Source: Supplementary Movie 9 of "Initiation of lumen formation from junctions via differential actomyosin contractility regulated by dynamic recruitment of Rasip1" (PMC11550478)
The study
The authors film living, anaesthetised zebrafish embryos as the dorsal longitudinal anastomotic vessel forms. They ask how endothelial cells set up and keep separate two compartments: the cell-cell junctions, and the apical membrane that the junctions enclose and that will face the lumen. They test what the protein Rasip1 does in this.

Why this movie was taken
It is one of a set following the junctional adhesion protein Cdh5 (VE-cadherin) at high time resolution, with wild-type embryos filmed for comparison. This embryo is a rasip1 (ubs28) mutant, imaged by confocal microscopy from 32 hours post-fertilization. There is a single greyscale panel; bright signal is Cdh5-Venus, a fluorescent Cdh5 reporter. The printed clock runs from 0 to 629 s, with about 38 distinct frames, so roughly 17 s apart. No scale bar is visible in the first and last frames. Which endothelial cells share this contact is not stated.

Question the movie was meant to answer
Without Rasip1, how does Cdh5 signal at the junctional boundary and in the area it encloses behave over about ten minutes?

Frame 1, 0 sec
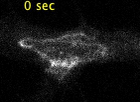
Endothelial cells of neighbouring sprouts are building the dorsal longitudinal anastomotic vessel. Where such cells meet, Cdh5 molecules on opposing membranes bind each other and couple through catenins to actin. From other work, the first contact normally widens into a junctional ring; junctional proteins including Cdh5 are removed from the membrane inside, which becomes apical and can open into lumen [PMC8380458]. Rasip1, an effector of the small GTPase Rap1, helps restrain RhoA-driven contractility. This embryo lacks functional Rasip1, so the test is whether Cdh5 stays at the boundary and out of the enclosed area.

At the start, the cells already share an elongated, roughly closed junction, so they can assemble a ring without Rasip1. Cdh5 is distributed unevenly along it: one long side is thin and faint, while the opposite side carries a broad, bright, mesh-like accumulation with weaker signal spreading beyond it. That could be overlapping membranes, clustered Cdh5 or a junction seen obliquely. One tip forms a small bright loop, perhaps a separate little junctional pocket.

The enclosed area is dimmer but not empty. Besides diffuse signal and a few puncta near the noise level, a straight Cdh5 strand runs beneath the arched part of the thin side toward the far tip, over roughly a third of the ring. It may be a linear Cdh5 assembly inside the ring, or the true boundary with the arch as a membrane flap. One frame cannot tell whether interior Cdh5 is being cleared.

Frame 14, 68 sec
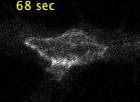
The junction is being remodelled at one end while the rest of the ring holds its place. The pointed tip draws steadily inward, shortening the contact by about 7% in about a minute, while the bright accumulation and the opposite end barely move, so this is not whole-embryo drift. Actomyosin pulling on Cdh5-catenin complexes probably drives the retraction, and losing Rasip1's restraint on RhoA could favour it, though a cell edge withdrawing would look similar and actin is not labelled.

As the tip retracts, its small loop loses its separate outline and becomes continuous with the main ring, so it was probably a narrow end of the ring rather than a separate pocket. Cdh5 along the adjoining oblique side now forms a more continuous band, perhaps because the same junction is packed into less length.

Diffuse Cdh5 persists inside the ring, showing no net clearance so far. The straight strand beneath the arch also persists, so it is a real structure lasting at least a minute rather than noise. The earlier punctum is no longer distinct, but noise prevents tracking it.

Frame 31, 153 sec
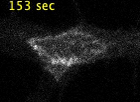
The endothelial cells are redistributing Cdh5 around the retracting tip. The tip draws in by another 4-5% of the contact's length by about 119 s and then holds, so shortening has slowed. Cdh5 first gathers into a compact patch at the tip, and by about 119 s its brightest focus sits just behind, on the oblique side, where it persists as the tip itself dims. Cadherin clusters may be sliding along the junction with actin, or Cdh5 may be dispersing at the tip while it clusters nearby; without tracking single clusters, these look alike.

The oblique junction also changes from a narrow line to a broader, looser band, and weak signal fills the notch between it and the spur outside the ring. This weakens my packing explanation: the membranes may instead be overlapping more or tilting, though a small focus shift could also blur them.

The large accumulation stays in place, so remodelling remains local. The straight strand beneath the arch is still clear to about 136 s and weakens by 153 s, but diffuse Cdh5 persists inside the ring with no sustained clearance.

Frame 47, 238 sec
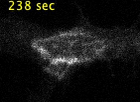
The endothelial cells keep shortening this contact from the same tip, but Cdh5 is now condensing along the junction instead of clearing from inside it. The tip creeps inward by roughly 4-5% of the contact's length while the far end holds. Behind it, the compact Cdh5 focus lengthens into a row of clusters by 187 s, then a broader band whose brightest part lies farther from the tip. Spreading clusters or flow along the junction could explain this.

The large accumulation narrows from a ragged mesh into a flatter, more continuous band without becoming brighter. Actomyosin may be straightening and compacting this junction, or a tilted contact may be turning edge-on. The spur beside it shows a faintly outlined triangle with a dim interior, clearest at 204–221 s, so it may be a small adjoining contact rather than simple overlap.

The straight strand toward the far tip is lost as a continuous line by about 204 s, so it lasted two to three minutes. Diffuse Cdh5 remains, with short, changeable streaks, the clearest in mid-ring at 221 s. Junctional remodelling therefore proceeds without visible apical clearance, though the streaks could be membrane folds, clusters or vesicles.

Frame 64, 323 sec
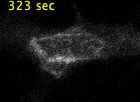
The endothelial cells have stopped shortening this contact: the formerly retracting tip holds its place relative to the far end, and the small shift of the whole ring, spur included, is drift. Pulling on the tip has probably eased or come into balance with adhesion and membrane tension, though actomyosin is not visible here.

Cdh5 is instead evening out along the oblique junction. Its compact focus, still distinct at 255 s, spreads into a longer band by 306 s and reaches a blunter tip by 323 s. Lateral spreading of clusters or local exchange with vesicles could do this; the band's changing width may partly reflect tilt. The large accumulation persists, so the ring remains strongly asymmetric.

The triangular spur keeps its outlined, dimmer interior, strengthening the idea of a small adjoining contact. Within the main ring, diffuse Cdh5 and fleeting puncta remain, so about five minutes have brought no sustained clearance even though the boundary stays intact.

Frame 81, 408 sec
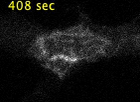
The endothelial cells are reshaping the end of the ring again, so the earlier halt was a pause. From about 374 s the pointed tip rounds into a blunt, steeper arc: the band nearest the tip steps inward by roughly 5% of the contact's length by 391–408 s, while the rest of the oblique junction stays where it was.

At the same time, weak Cdh5 signal appears outside the oblique junction, over vessel that held little Cdh5 until about 306 s; the signal there has about doubled. It is therefore new spread beyond the boundary, not simply cadherin left behind a moving junction. The cell edge may be sliding over its neighbour: in wild-type vessels of this kind, actin-rich lamellipodia emerge from junctions with Cdh5 broadly distributed in them [PMC6119192]. A tilting contact would look similar, and actin is unseen.

Cdh5 is also becoming more unequal around the ring. By 408 s the oblique band fades and breaks up, with a weak stretch separating it from the large accumulation, which condenses into a narrow, wavy row of clusters. The opposite long side blurs from a thin line into a diffuse zone. Because the accumulation stays sharp, general defocus is unlikely, though parts of the ring may have left the focal plane.

Streaks and puncta inside come and go without clearance, so boundary and enclosed membrane are now less distinct along much of the ring.

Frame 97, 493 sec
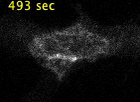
The endothelial cells narrow the strongest stretch of junction while Cdh5 spreads beyond the reshaped end. The weak signal outside the blunt arc grows quickly between 408 and 425 s and forms a flap about a tenth of the contact's length, which stays to 493 s. The arc's brief inward step is also undone near the tip, so the last reshaping was not steady shortening. Signal farther along the vessel does not change, which argues against a general focus shift; a spreading, overlapping cell edge is probable, though a contact tilting over would look similar.

The wavy row of clusters fills in and flattens into a nearly continuous band by 459–476 s, reaching slightly farther toward the reshaped end. By 493 s its Cdh5 is uneven again, with the brightest cluster at the opposite end of the band. Tension along the junction could straighten it, while cadherin clusters merge or slide with actin, although a contact turning edge-on would look similar. The oblique junction beside the flap loses about 40% of its peak Cdh5 signal after 374 s.

Inside the arc, Cdh5 dims by about a fifth in a small pocket, and by 493 s a faint line begins to border it on the mid-ring side. The rest of the enclosed area keeps its diffuse Cdh5, so this is local patterning rather than sustained clearance. The adjoining triangular contact persists with a dim interior.

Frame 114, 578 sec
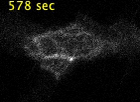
The endothelial cells are drawing Cdh5 back into defined strands, and one of these crosses the membrane the ring encloses. At the blunt end, Cdh5 gathers at the corner nearest the thin long side, then forms a thin line joining that corner to the large accumulation by 544–561 s, so the earlier dispersal there was temporary. That line loosens again by 578 s, while the weak flap of signal beyond it persists.

The faint line bordering the dim pocket becomes a clear strand by 510 s and is sharpest at 561 s, running inward from the long side opposite the accumulation. By 578 s it curves toward the accumulation, partly enclosing the pocket. Lasting more than a minute in one place, it is unlikely to be noise. Cadherin clusters may be assembling an extra contact within the would-be apical area, as poor separation without Rasip1 could allow, but a lasting membrane fold would look similar. A second short, bright strand lies near the far end at 561 s only.

The accumulation's brightest cluster tightens where the triangular contact meets the ring, perhaps a tension-bearing junction vertex. Cdh5 inside is thus becoming more patterned, without overall clearance.

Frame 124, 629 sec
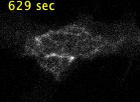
The endothelial cells keep the Cdh5 strand that crosses the enclosed membrane, although it becomes fainter and more broken after 578 s. Weak in any single frame, it can still be followed through 595–629 s in the same place, so it has lasted about two minutes and is a better candidate for a linear Cdh5 assembly, or a stable fold, than for a passing flicker. The pocket beside it refills with diffuse Cdh5, so its dimming was temporary.

At the boundary, the large accumulation briefly broadens and looks partly double-stranded at 595 s, then is again a thin line bowed into the ring by 629 s, perhaps as overlapping membranes align or tension pulls clusters together. Its end cluster broadens, then tightens with a short tail along the triangular contact, supporting a shared junction vertex. Cdh5 also concentrates at the corner of the blunt end nearest the thin long side, while the flap of weaker signal beyond the arc is as strong as at any time.

Diffuse Cdh5 still fills the ring. In the wild-type movie of this set, the enclosed area also has some haze and a moving punctum, but its boundary is more even and no strand crosses the area. Over ten minutes this mutant keeps and remodels its junction without sustained apical clearance, and it is the strand and uneven boundary, more than the haze, that fit Rasip1 helping to separate the compartments. From other work, rasip1 mutants form reticulated junctions inside the apical compartment [PMC8380458] and enrich myosin there [PMC11564304].

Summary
Endothelial cells join through Cdh5, which binds between opposing membranes and couples through catenins to actin; from other work, Cdh5 normally leaves the membrane inside the junctional ring as it becomes apical. In this rasip1 mutant a roughly closed, uneven ring already exists at 0 s, with Cdh5 heavily accumulated on one long side, diffuse signal inside, and a straight strand beneath the thin side that lasts to about 150 s. The ring's pointed tip retracts by about 15% of the contact's length, nearly half of it by 68 s and the rest by about 255 s, while Cdh5 gathers behind it and then spreads along the oblique junction by 323 s. After a pause, the tip rounds into a blunt arc (374–408 s) and Cdh5 signal spreads outward beyond it, forming a flap by 425 s that remains to the end. The oblique junction loses definition, while the large accumulation narrows from a broad mesh into a thin, bowed line ending in a bright cluster (408–629 s). A second strand crosses the enclosed membrane from about 493–510 s, is sharpest at 561 s and is fainter but still traceable at 629 s. Actomyosin tension and spreading cell edges could drive the reshaping, but actin is not labelled.

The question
Partly answered. Without functional Rasip1, these cells keep a recognisable Cdh5 boundary for ten minutes, but it is uneven and unstable: one side narrows (0, 323, 493 and 629 s) while the blunt end turns diffuse (425–493 s). The enclosed area keeps its diffuse Cdh5 at a steady level after allowing for bleaching; a small pocket dims from about 425 s but refills. Cdh5 inside also forms linear strands that last about two minutes (0–136 s and about 500–629 s), the early one possibly part of the boundary. The wild-type movie of the same set shows an even, continuous boundary and no crossing strand, but it too has interior haze, about a third of its boundary level, and a moving punctum. Haze alone is therefore weak evidence; the strands and uneven boundary are stronger evidence of poor separation. Other work reports reticulated junctions [PMC8380458] and extra myosin [PMC11564304] inside the apical compartment of rasip1 mutants. Tilt and out-of-focus signal remain possible, apical membrane is not marked, and this compares one embryo with one.

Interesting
First, the accumulation narrows without a comparable rise in peak signal, while the oblique junction weakens by about 40% (374–442 s). Tension or local cadherin trafficking may differ between sides of one ring. The asymmetry is clear, its cause uncertain; laser cutting and Cdh5 FRAP on each side, with volumetric imaging to exclude tilt, would test this.

Second, the accumulation's bright end cluster lies where the ring meets the triangular spur (493 and 629 s). It may be a tension-bearing vertex shared with a second small contact, whose dim interior could be another apical patch. I am moderately confident of the contact, less of the vertex. Mosaic membrane labelling would show which cells meet there, and an apical marker would test the patch.

Third, Cdh5 spreads past the blunt end over vessel that held little before: the signal there rises about threefold between 306 and 425 s and reaches about a tenth of the contact's length. It resembles junction-based lamellipodia, which carry broadly distributed Cdh5 and last about six minutes in wild type [PMC6119192], although a tilting contact is possible. Actin labelling in 3D, with and without Rac1 inhibition, could separate these.

